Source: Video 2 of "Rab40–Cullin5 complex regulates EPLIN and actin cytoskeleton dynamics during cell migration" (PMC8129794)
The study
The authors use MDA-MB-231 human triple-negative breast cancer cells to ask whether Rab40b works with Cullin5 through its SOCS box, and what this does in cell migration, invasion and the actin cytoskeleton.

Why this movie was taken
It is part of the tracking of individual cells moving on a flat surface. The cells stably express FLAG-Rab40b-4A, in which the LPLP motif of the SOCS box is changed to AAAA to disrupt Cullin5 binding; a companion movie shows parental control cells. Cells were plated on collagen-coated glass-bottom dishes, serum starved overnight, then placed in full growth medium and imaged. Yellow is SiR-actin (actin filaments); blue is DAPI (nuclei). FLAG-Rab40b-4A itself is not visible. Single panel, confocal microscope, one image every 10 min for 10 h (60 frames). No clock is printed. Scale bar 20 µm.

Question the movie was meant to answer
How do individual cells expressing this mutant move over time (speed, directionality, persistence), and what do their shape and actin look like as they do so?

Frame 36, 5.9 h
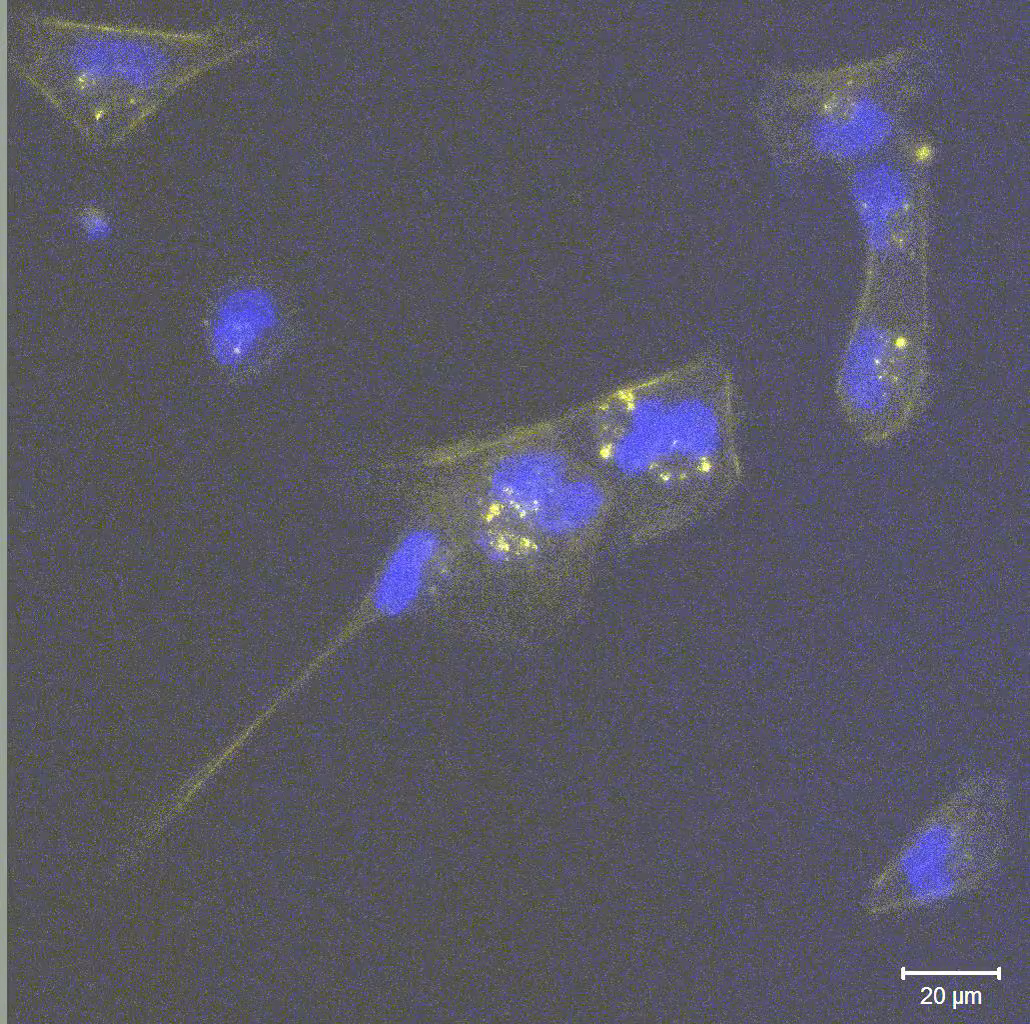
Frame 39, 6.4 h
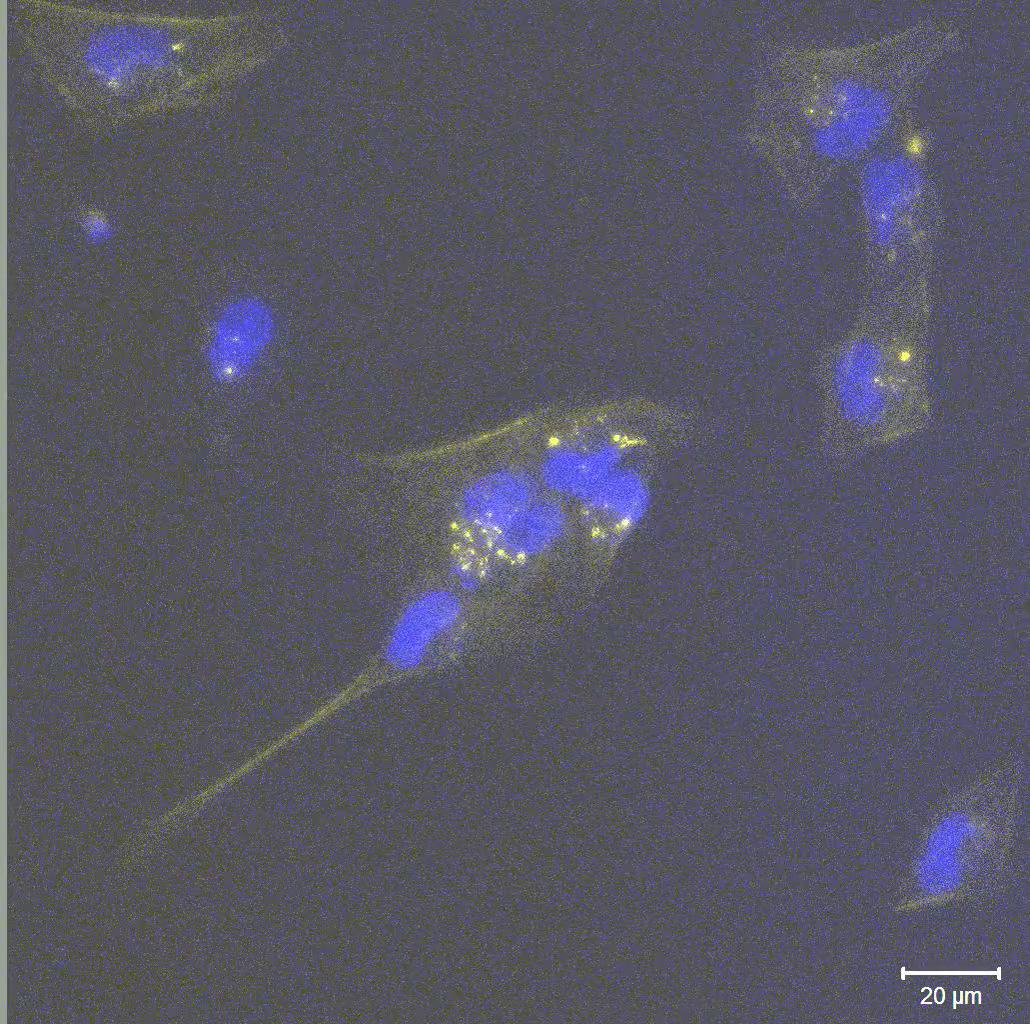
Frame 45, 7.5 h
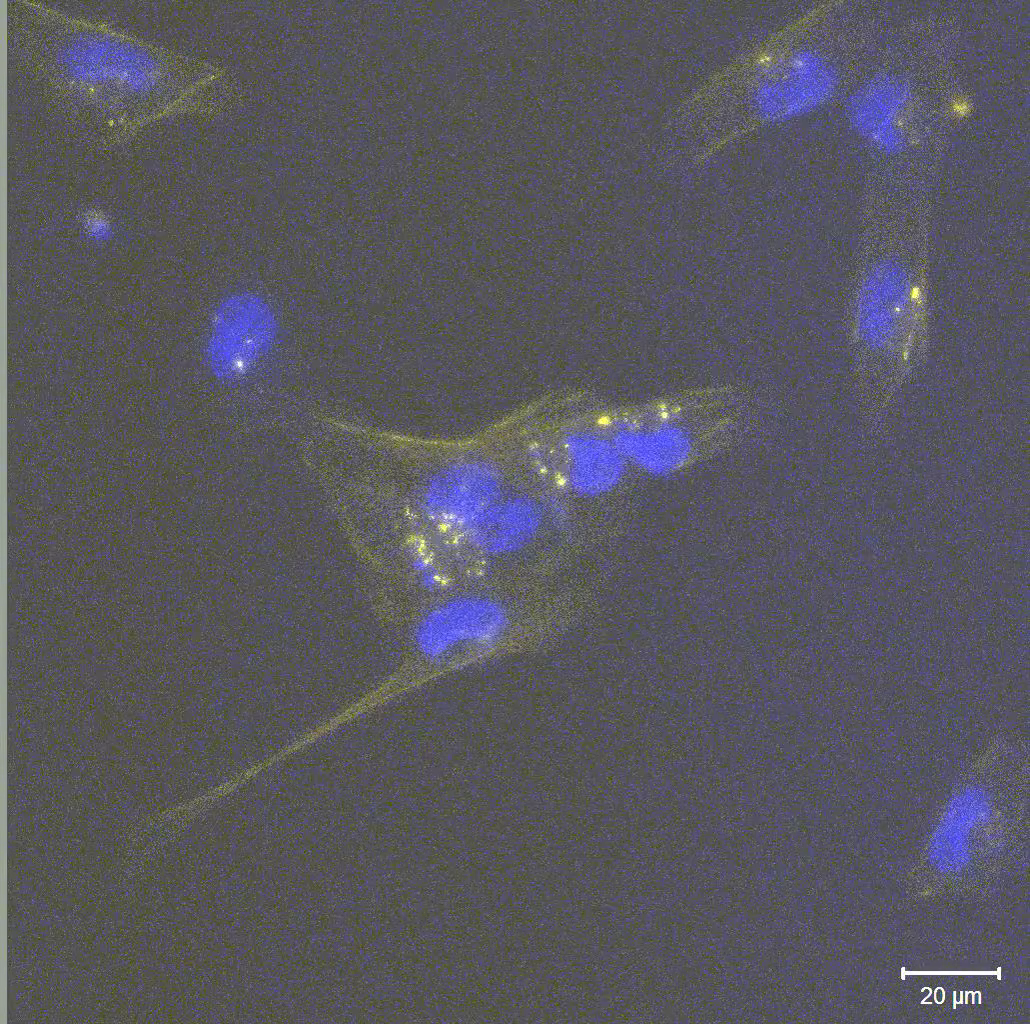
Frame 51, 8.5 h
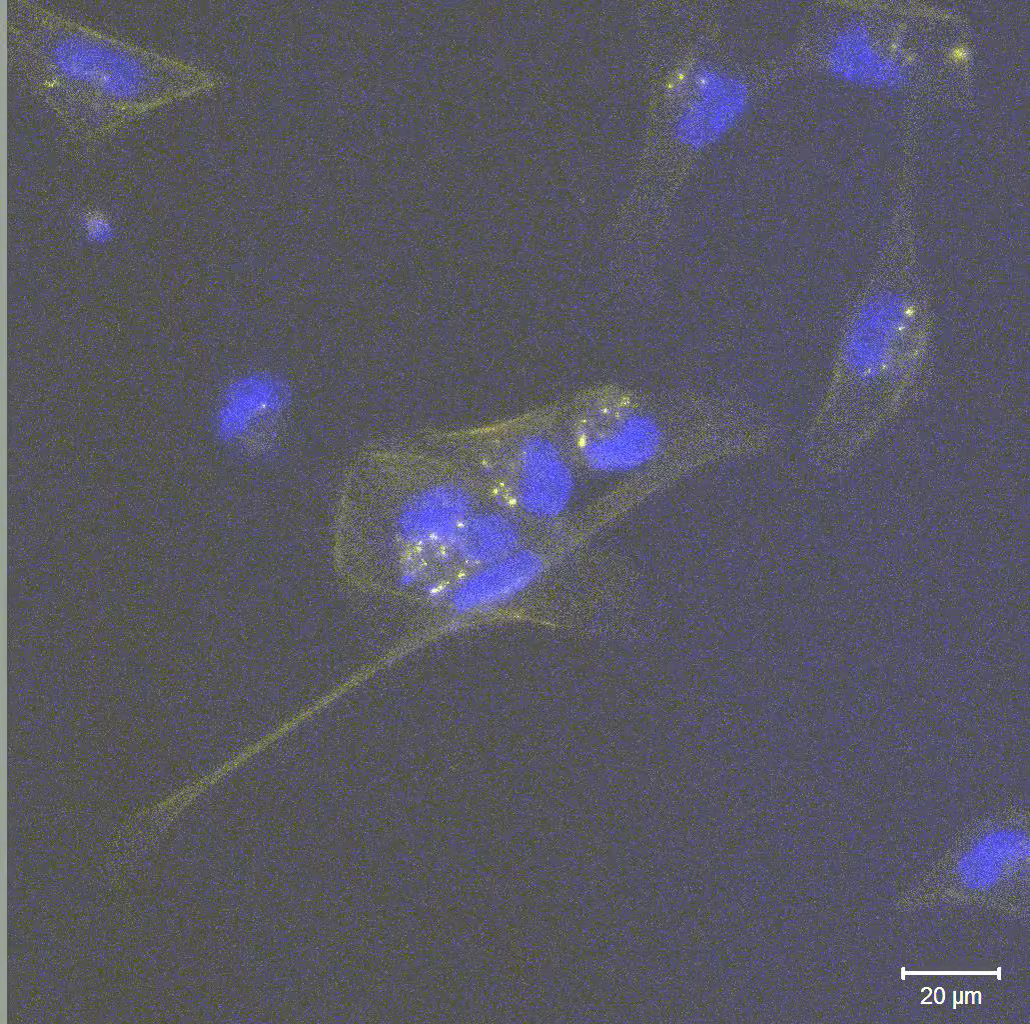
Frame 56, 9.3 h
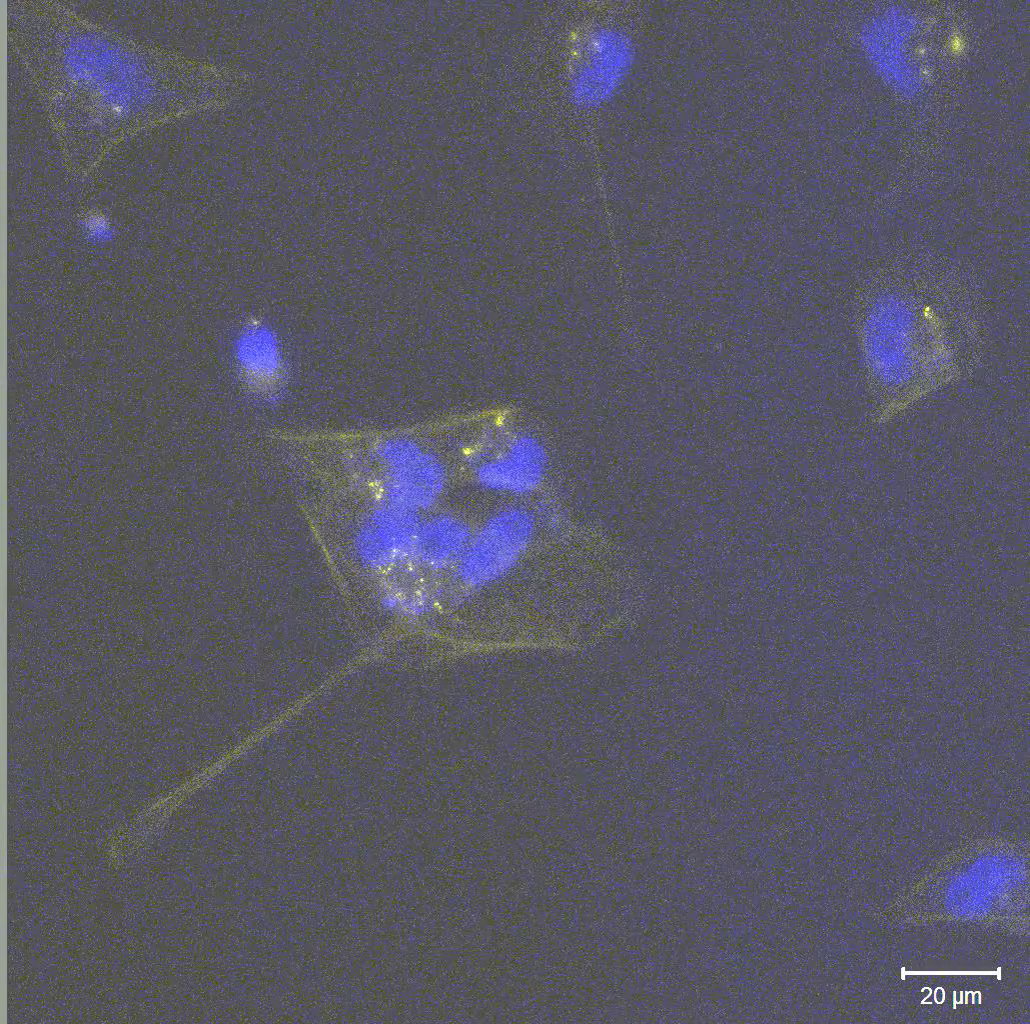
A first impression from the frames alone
The spindle cell orbits the large binucleate cell while its tail stays anchored, and the cluster partly rotates. The notes describe separate sideways steps, nuclear turning and reversals. Read together, the spindle nucleus moves progressively around the large cell's nuclei. It lies on their tail-facing side at 5.9 h, crosswise beside them at 7.1-7.5 h, on the far flank at 8.5 h, and opposite its starting side by 9.3-10.0 h. By eye this is more than a third of a turn. After 8.5 h the close-pair nuclei on the other side move the opposite way, which is the same sense of rotation, while the large cell's nuclei act as a slow pivot. The tail still runs to its old anchor, so it appears to wrap the cluster. Coherent rotation of confined epithelial groups is known. Here, anchorage plus failed contact release could turn lost net travel into circulation. This is inference, and nuclear identity has to hold through the crowded frames.

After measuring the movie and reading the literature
Tethered cell passes neighbour; cluster briefly turns
In one small cluster, a breast cancer cell still held by a long straight tail moved round to the far side of a large neighbour while that neighbour moved the other way, and the cluster then seemed to turn together for about 1.5 hours, much as groups of this cell line are already known to do.

What cannot be settled comes first. This is one cluster, without a membrane label, matched parental cluster or perturbation, so no cause can be tested. The late collective turn is borderline: p=0.058 after correcting for choosing the window. The one earlier four-cell cluster in the same movie showed no significant net rotation.

The change of position is real. The spindle nucleus is distinct throughout, and its bearing about the large cell's nuclei turns 158 degrees counter-clockwise in frames 36-60. The large cell is not a fixed hub: it moved 29 um net, opposite to the spindle nucleus. Yet about 114 of the 158 degrees come from the spindle nucleus's own motion, and its path is curved, 49 um travelled for 25.5 um net. A straight pass between the same end points would give the same angle, so total angle cannot distinguish passing from orbiting.

The tail does not wrap. It is straight, and seen from its anchor the nucleus stays between 32 and 44 degrees. It first swings sideways at about 72-76 um from the anchor, then moves out to 100 um.

Before frame 50 there is no coherent group turn, and the close pair swapped by about 190 degrees clockwise in frames 36-44, the opposite sense. In frames 50-60, 5 of 5 steps are counter-clockwise. The large cell's interior turns as well: about 60 degrees by image matching in frames 48-60, against -9 in frames 36-48. Rotation leaves 57-81% of relative motion unexplained, so the turn is not rigid.

In parental Video 1, 1 of 3 pairs followed passed with a turn of about 171 degrees; the other two turned 52 degrees without passing. Passing thus occurs without the mutant, but I cannot compare frequencies.

The source paper quantifies individual speed and directionality and mentions clumps with apparent loss of contact inhibition; no rotation was found in its text or in Figs. 2, S1 and S5. Parental MDA-MB-231 doublets and quadruplets are already known to rotate non-rigidly, with swaps and reversals, and walk-past is a known collision outcome.

I therefore read this as a passing event followed by a probable brief rotation of a known kind. What remains new is small: one member was tethered by its tail while it happened. Whether the tether or the mutant matters is untested.

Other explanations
Cause and amount of rotation are separate questions, so these overlap.
1. Anchored tail plus failed contact release turns lost travel into circulation (first reader): about 10%. For: tail tip stays put, S's path is curved. Against: tail straight, S ends 25 um further out, the pair turned the other way earlier, untethered parental cells rotate in print. Untested.
2. Passing and compaction with no true group rotation: about 25%. For: p=0.058 corrected, large non-rigid residual, none in the earlier cluster. Against: L's interior turns, 5 of 5 steps agree. L turning alone could be its own internal rotation.
3. A genuine orbit of S from the start (frame 36): about 10%. For: 114 of 158 deg from S's own motion, curved path. Against: no group circulation before frame 50; bearing from the anchor changes little.
4. Rab40b-4A effect: cannot tell; no matched parental cluster.
5. Swapped nuclei or drift: under 5% for S (isolated, and angles are relative). Close-pair identity in frames 36-44 rests on spot continuity and is less secure.

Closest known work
PMC8491951 (opened), nearest: parental MDA-MB-231 doublets 'almost invariably' rotate with reversals (57 tracked); quadruplets rotate non-rigidly with swaps and changes of sense (40 tracked, period 638 +/- 448 min). Same: cell line, small unconfined cluster, swaps, either sense. Left as new: one late cluster in a Rab40b-4A line that includes a tail-anchored member and a two-nucleus cell; my keyword search of that paper found neither.
PMC5161303 (opened): model in which walk-past is a known collision outcome resembling pair rotation. Differs: model on stripes.
PMC9943890 (opened): unconfined T84 colonies rotate. Differs: epithelial, larger.

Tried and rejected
My earlier wording that the orbit is 'nearly a straight path' is withdrawn: S's straightness is 0.52. The straight-line-pass test is uninformative by construction. Watershed merged touching nuclei; Gaussian tracking mixed overlapping nuclei, so centroids were placed by hand. Second cluster, frames 5-30: no significant rotation. Tail tip by threshold was noisy, replaced by ridge fit (its frame-36 fit is poor, rms 8.5 px). A debris drift check failed. Searches 24, 26, 29, 30 gave little beyond the walk-past model.

